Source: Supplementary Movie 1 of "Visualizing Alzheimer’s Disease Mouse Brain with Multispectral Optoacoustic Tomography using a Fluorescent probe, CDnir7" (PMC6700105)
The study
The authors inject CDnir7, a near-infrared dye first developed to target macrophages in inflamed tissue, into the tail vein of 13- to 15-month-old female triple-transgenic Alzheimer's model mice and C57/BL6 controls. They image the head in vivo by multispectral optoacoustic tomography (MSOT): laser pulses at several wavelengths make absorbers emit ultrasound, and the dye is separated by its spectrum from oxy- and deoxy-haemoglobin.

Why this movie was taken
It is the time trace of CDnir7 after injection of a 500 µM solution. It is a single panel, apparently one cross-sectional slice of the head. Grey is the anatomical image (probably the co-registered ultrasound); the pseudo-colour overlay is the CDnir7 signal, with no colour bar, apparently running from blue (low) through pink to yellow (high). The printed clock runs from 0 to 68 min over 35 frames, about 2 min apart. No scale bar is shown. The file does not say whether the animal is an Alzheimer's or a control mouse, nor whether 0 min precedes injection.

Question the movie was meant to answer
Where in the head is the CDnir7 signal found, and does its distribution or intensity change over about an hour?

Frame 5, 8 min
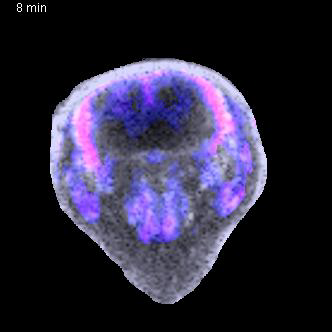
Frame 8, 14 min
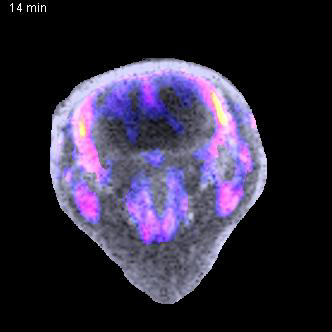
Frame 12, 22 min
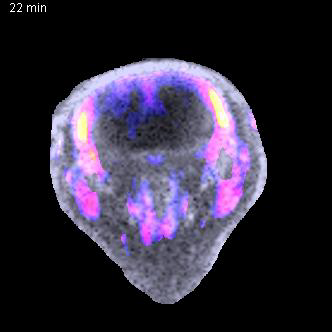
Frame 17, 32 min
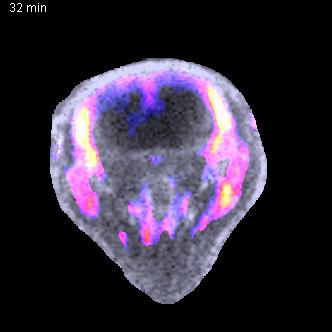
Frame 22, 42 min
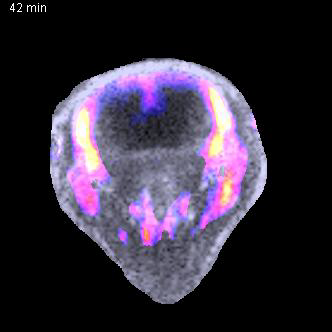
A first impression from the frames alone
Signal builds up at the dorsal brain border and midline while the interior loses it. In the frames, the early midline streak weakens after 2 min, then the dorsal margin and midline strengthen to about 32 min. The midline stays strong to 68 min, while diffuse interior signal and the deep prongs recede. Dye that simply followed plasma should fall at both sites. Known: dural vessels lack the tight barrier of brain capillaries, and macrophages lie along dural sinuses. Inference: a macrophage-directed dye could be retained in parasagittal dura or in outer cortex by glia. Sinus blood, scalp signal or weaker light at depth could produce part of this. The divergence in time is harder to explain by fixed depth loss alone.

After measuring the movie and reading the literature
Fading brain interior is probably not dye washout
In one mouse, dye signal along the top edge and midline of the brain grows over an hour, but most of the interior signal that fades was already there before injection and ends below its starting level, so the fading is probably mainly an imaging error and not dye leaving the brain.

What could not be tested comes first: there is one time series of one mouse, with no raw wavelengths, fluence correction, non-targeted dye, perfusion or dural stain. The cause of either trend is therefore inferred.

The pattern itself is in the pixels. The upper midline reads 9 before injection, 41 at 2 min, about 35 at 6-8 min and 67-69 at the end. The dorsal margin rises to about 30 by 32 min; afterwards the left falls and the right roughly holds. The interior outside the midline drops from about 6 to under 2. Head outline and colour scaling do not explain this.

The reading as retention at the border with loss from the interior is not supported. The first frame looks the same as the paper's AD 'Prescan' panel, so the blue interior at 0 min is not injected dye. Of 35 interior tiles, 29 end below their own prescan level and 2 above; a colour measure free of the inversion gives 31 and 2. The index measure detects the midline and band rises. Dye washing out can return to baseline but should not pass it. Against this, 15 of 35 tiles first rise by 2-18 min, so some early dye probably does enter and leave. Also, scalp grey changes between prescan and 2 min, so the baseline may not be perfectly matched.

A likely mechanism is optical: linear unmixing without stated fluence correction, while dye builds up in the shell above. That depth distorts such fits is published. Here it is untested, and the frame-to-frame correlation did not support it (r = -0.13). The paper's own AD sections show deep staining in 12 of 12 panels, where the movie ends near zero, though no uninjected section or perfusion is described.

The midline rise starts within 2 min where the superior sagittal sinus lies, as the authors label it, so it is probably partly circulating dye. In the one AD mouse shown, sinus haemoglobin also grows from almost nothing over the hour; in the one control it is present from the start. Cross-talk, blood volume and gain cannot be separated. The midline does not widen, and Iba1 overlap in cortex was low. Dural retention stays open at about 8%.

The nearest work opened is PMC3266258 on MSOT dye kinetics. What is added is a caution from one animal: a dark interior in this movie should not be read as dye leaving without baseline subtraction and fluence correction.

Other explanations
1. Dural or dural-macrophage retention (about 10% as main cause). For: slow upper-midline rise, right band holds. Against: left band falls after about 32 min; midline width does not grow (11-13 px in most sampled frames after 2 min, up to 15). Iba1 overlap was low in cortex; dura not examined.
2. Outer-cortex astrocytes, the authors' view (about 15% for the band). For: vimentin overlap; brighter CDnir7 in AD than control cortex in one pair of fields. Against: stain is not confined to the dorsal rim; vimentin staining is similar in AD and control.
3. Interior washout of real dye as the main cause (about 20%, raised after). For: 15 of 35 tiles rise then fall. Against: 29 of 35 end below prescan; mean at 2 min is nearly the prescan mean.
4. Small position or gain change between prescan and 2 min (about 10%). For: scalp grey falls 206 to 175 and image change is largest there. Against: at 2 min tiles split 9 up, 12 down; the decline is gradual over the following hour.
5. Per-frame colour scaling (under 5%): bright percentile climbs.
6. Haemodynamic change under anaesthesia (about 15% contribution): fits; not separable from cross-talk here.

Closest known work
Nearest opened: PMC3266258, MSOT dye kinetics by linear unmixing; says wavelength-dependent fluence must be corrected or assumed negligible near the skin. Same method, abdomen, no brain interior falling below baseline.
PMC4931322 (opened): depth corrupts linear unmixing; for oxygenation, not for dye building up above.
PMC9165274 (opened): tau dye PBB5 in mouse brain; cortex, sinus and hippocampus curves, unmixing checked against baseline subtraction. Different dye and system; that check is missing here.
PMC6700105 (source, opened): same data, no comment on the interior loss.
PMC6969040, PMC10008553, PMC12489351 (summaries only): parasagittal dura and dural macrophages with cerebrospinal fluid, not an intravenous dye.
Left as new: only the example, one mouse whose interior falls below its prescan level. The principle is known.

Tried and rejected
Alpha and screen blending for the overlay. Per-frame autoscaling. Whole-head motion after 2 min. Frame-to-frame coupling of interior and superficial signal came out against my mechanism: r = -0.13. Midline broadening: none found. The statement that almost no early interior dye is present was dropped after 15 of 35 tiles rose. First script failed.

